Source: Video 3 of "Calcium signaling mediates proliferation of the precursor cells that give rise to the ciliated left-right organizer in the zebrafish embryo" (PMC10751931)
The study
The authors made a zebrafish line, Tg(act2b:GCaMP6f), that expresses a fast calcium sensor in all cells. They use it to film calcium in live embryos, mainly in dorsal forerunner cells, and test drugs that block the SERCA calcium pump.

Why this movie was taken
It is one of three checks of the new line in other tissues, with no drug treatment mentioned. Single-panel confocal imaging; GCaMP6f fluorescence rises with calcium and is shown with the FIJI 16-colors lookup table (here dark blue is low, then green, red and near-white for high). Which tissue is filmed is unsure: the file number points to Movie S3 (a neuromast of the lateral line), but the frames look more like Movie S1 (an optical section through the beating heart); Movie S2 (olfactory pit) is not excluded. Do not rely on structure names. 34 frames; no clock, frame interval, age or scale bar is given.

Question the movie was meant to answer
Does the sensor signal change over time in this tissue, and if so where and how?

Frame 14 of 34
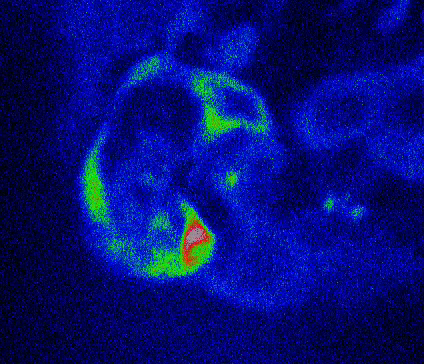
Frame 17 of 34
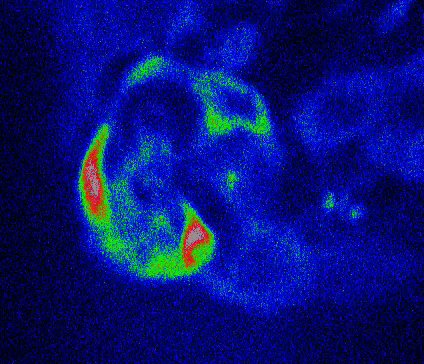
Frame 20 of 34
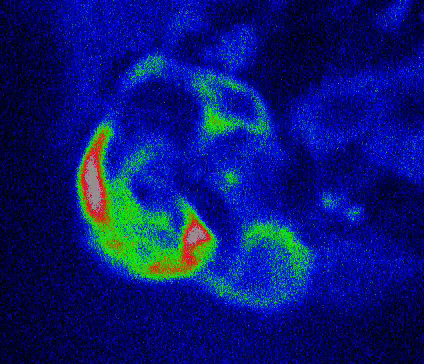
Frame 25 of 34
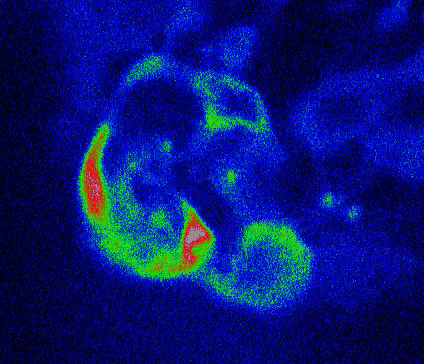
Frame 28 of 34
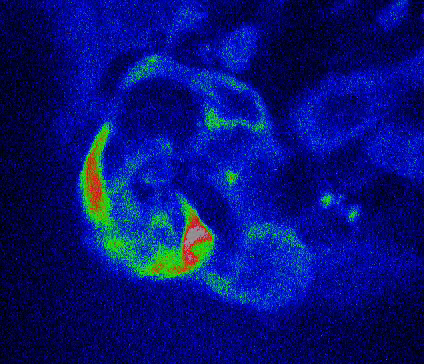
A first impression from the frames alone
Calcium rises may travel around the rim in the same order twice. Seen: in the first round the ringed cell peaks at 15 and the cap at about 16. The crescent climbs at 16 to 17, the rim toward the wedge at 17 to 18, and the round cell emerges at 18 and peaks at 20. In the second round the ringed cell and cap peak at 22, the crescent's near-saturated area looks fuller again at 23 to 24, and the round cell peaks at 25. Inference: a slow signal may circulate through the outer cells, by gap junctions or released ATP. The earlier notes concluded that no fixed order exists. Against circulation, the crescent and round cell step up together at 20, and at 31 to 34 the round cell precedes the crescent with the ringed cell silent. Two rounds could be chance.

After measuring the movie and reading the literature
Calcium flashes follow the rim once, not twice
After a brief loss of focus, cells at the edge of a small zebrafish organ (probably a lateral-line sense organ) lit up with calcium one after another, but only one of two rounds clearly followed that path, so this one movie does not show a signal circling the organ.

Tests against the claim come first. If a calcium signal circled this organ, the second round should rise in the order of the first. It does not: over frames 19-25 five of seven regions rise most at frame 20, and the ringed cell and cap, supposed to lead, at 21 (tau -0.69). An artificial repeat of round one is recovered well by the same measurement (median +0.82). Lagged correlations between the three main units are not significant (p=0.33-0.57). Blocking gap junctions or ATP signalling, the needed test of mechanism, cannot be done here.

What is seen is simpler. The organ, probably a lateral-line neuromast (inference; Video1 looks like a heart and Video2 like a pit), is quiet for eight frames. It shifts and defocuses over 9-13. Outer cells then flash. Round one is ordered in its half-rises, from the ringed cell at 14.2 to the round outside cell at 18.7, with a smooth lag down the crescent and rim. Yet all three units leave baseline at frame 14, so different rise speeds after a common trigger would look alike.

The evidence for a second lap deserves stating. If the step at 20 is ignored, ringed cell, cap, crescent and round cell do rise in order at 21-25, with tau +0.87. But that window was picked to fit, and three of seven regions on the path do not rise then. Random time-shifts give the order twice in 3-41% of trials, depending on choices. From 29 the round cell rises again with the ringed cell silent. The count is one clear ordered round of two, in one movie.

The common step at 20 is not a global focus or display jump, since static regions stay within 0.015. The units are few: ringed cell with cap, crescent with rim and inner face, and the round cell, which still shares some variation with the rim (r=0.48).

The best reading is irregular transients in a few locally coupled outer units. That movement started them is untested; the authors mention movement-activated flux in hair cells, but a second blur at 26 is followed by no ringed-cell or cap event.

No source figure shows this experiment; the figures and table opened concern DFCs. The closest opened paper, PMC9112283, already reports coupled supporting-cell activity, strongest in mantle cells, with no wave across the organ. What remains new is one unrepeated ordered round.

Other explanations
1. A signal repeatedly circulating around the rim (about 6%). For: ordered round 1; ringed cell, cap, crescent, round cell at 21-25 in the claimed order (tau +0.87, chosen window). Against: tau -0.69 on the full window, no rise in 3 of 7 ROIs on the path at 23-25, round cell alone at 29-32, null 3-41%, lag tests p=0.33-0.57.
2. A single travelling wave in round 1 only (about 10%). For: half-rises in spatial order, smooth crescent-rim lag. Against: n=1; all units begin at frame 14; dark gap between cap and crescent; different rise speeds after a common trigger would look the same.
3. Focus or display artefact for the whole pattern (about 4%). For: blur at 9-13, 20, 26; saturating colours; ringed cell and cap contaminated at 13-14. Against: static regions unchanged at 20, in-plane blur control.
4. ROIs that cut one cell twice (likely in part, compatible with the best explanation). For: r=0.89 and 0.71-0.89. Not testable without a membrane marker.
Other or mixed: about 5%.

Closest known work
Nearest, opened: PMC9112283. Neuromast supporting cells have spontaneous calcium signals; neighbours correlate (R about 0.50), reduced by the gap-junction blocker FFA; P2yr1 and ER release are involved; coupling is higher in outer mantle cells; waves did not propagate across the organ. Same: outer-cell transients, local coupling, no established organ-wide wave. Differs: volumetric, timed and marked cells there; one plane, no clock, unknown cells here, after a disturbance. Left as new: only a single ordered round along the rim following a defocus (n=1).
PMC8197303 (opened): ubiquitous GCaMP6s, heat; a neuromast-like structure peaks twice, the second spreading from one central cell outward. Different trigger and path.
PMC5895622 (opened): gap junctions between neuromast supporting cells; evoked hair-cell signals.
PMC7612129 (opened): hair-cell development; no such wave in the passages found.
PMC8455828 (abstract opening only): propagating supporting-cell transients in mouse ear.

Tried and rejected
In-plane blur as the cause: lowers crescent and cap, barely changes round cell and inner face, cannot create the rise at 20. Axial jump at 20: static regions change by at most 0.015; local tilt not excluded. Drift: fixed ROIs adequate for wedge and background; the bright spots at right move a few pixels. LUT inversion: approximate and compressive; counts of coloured pixels give the same peaks for ringed cell (15, 21-22), crescent (18, 20, 23) and round cell (20, 25, 32). Sensitivity: 500 injected repeats of round 1 are detected with median tau +0.82, 5th percentile +0.48. Automatic event detection is looser than the hand list: it lists the round cell's creep at frame 14 as an event, which raises the null to 9-41%. My first single 21% figure depended on window and ties, and is now given as a range. A check failed on an import.

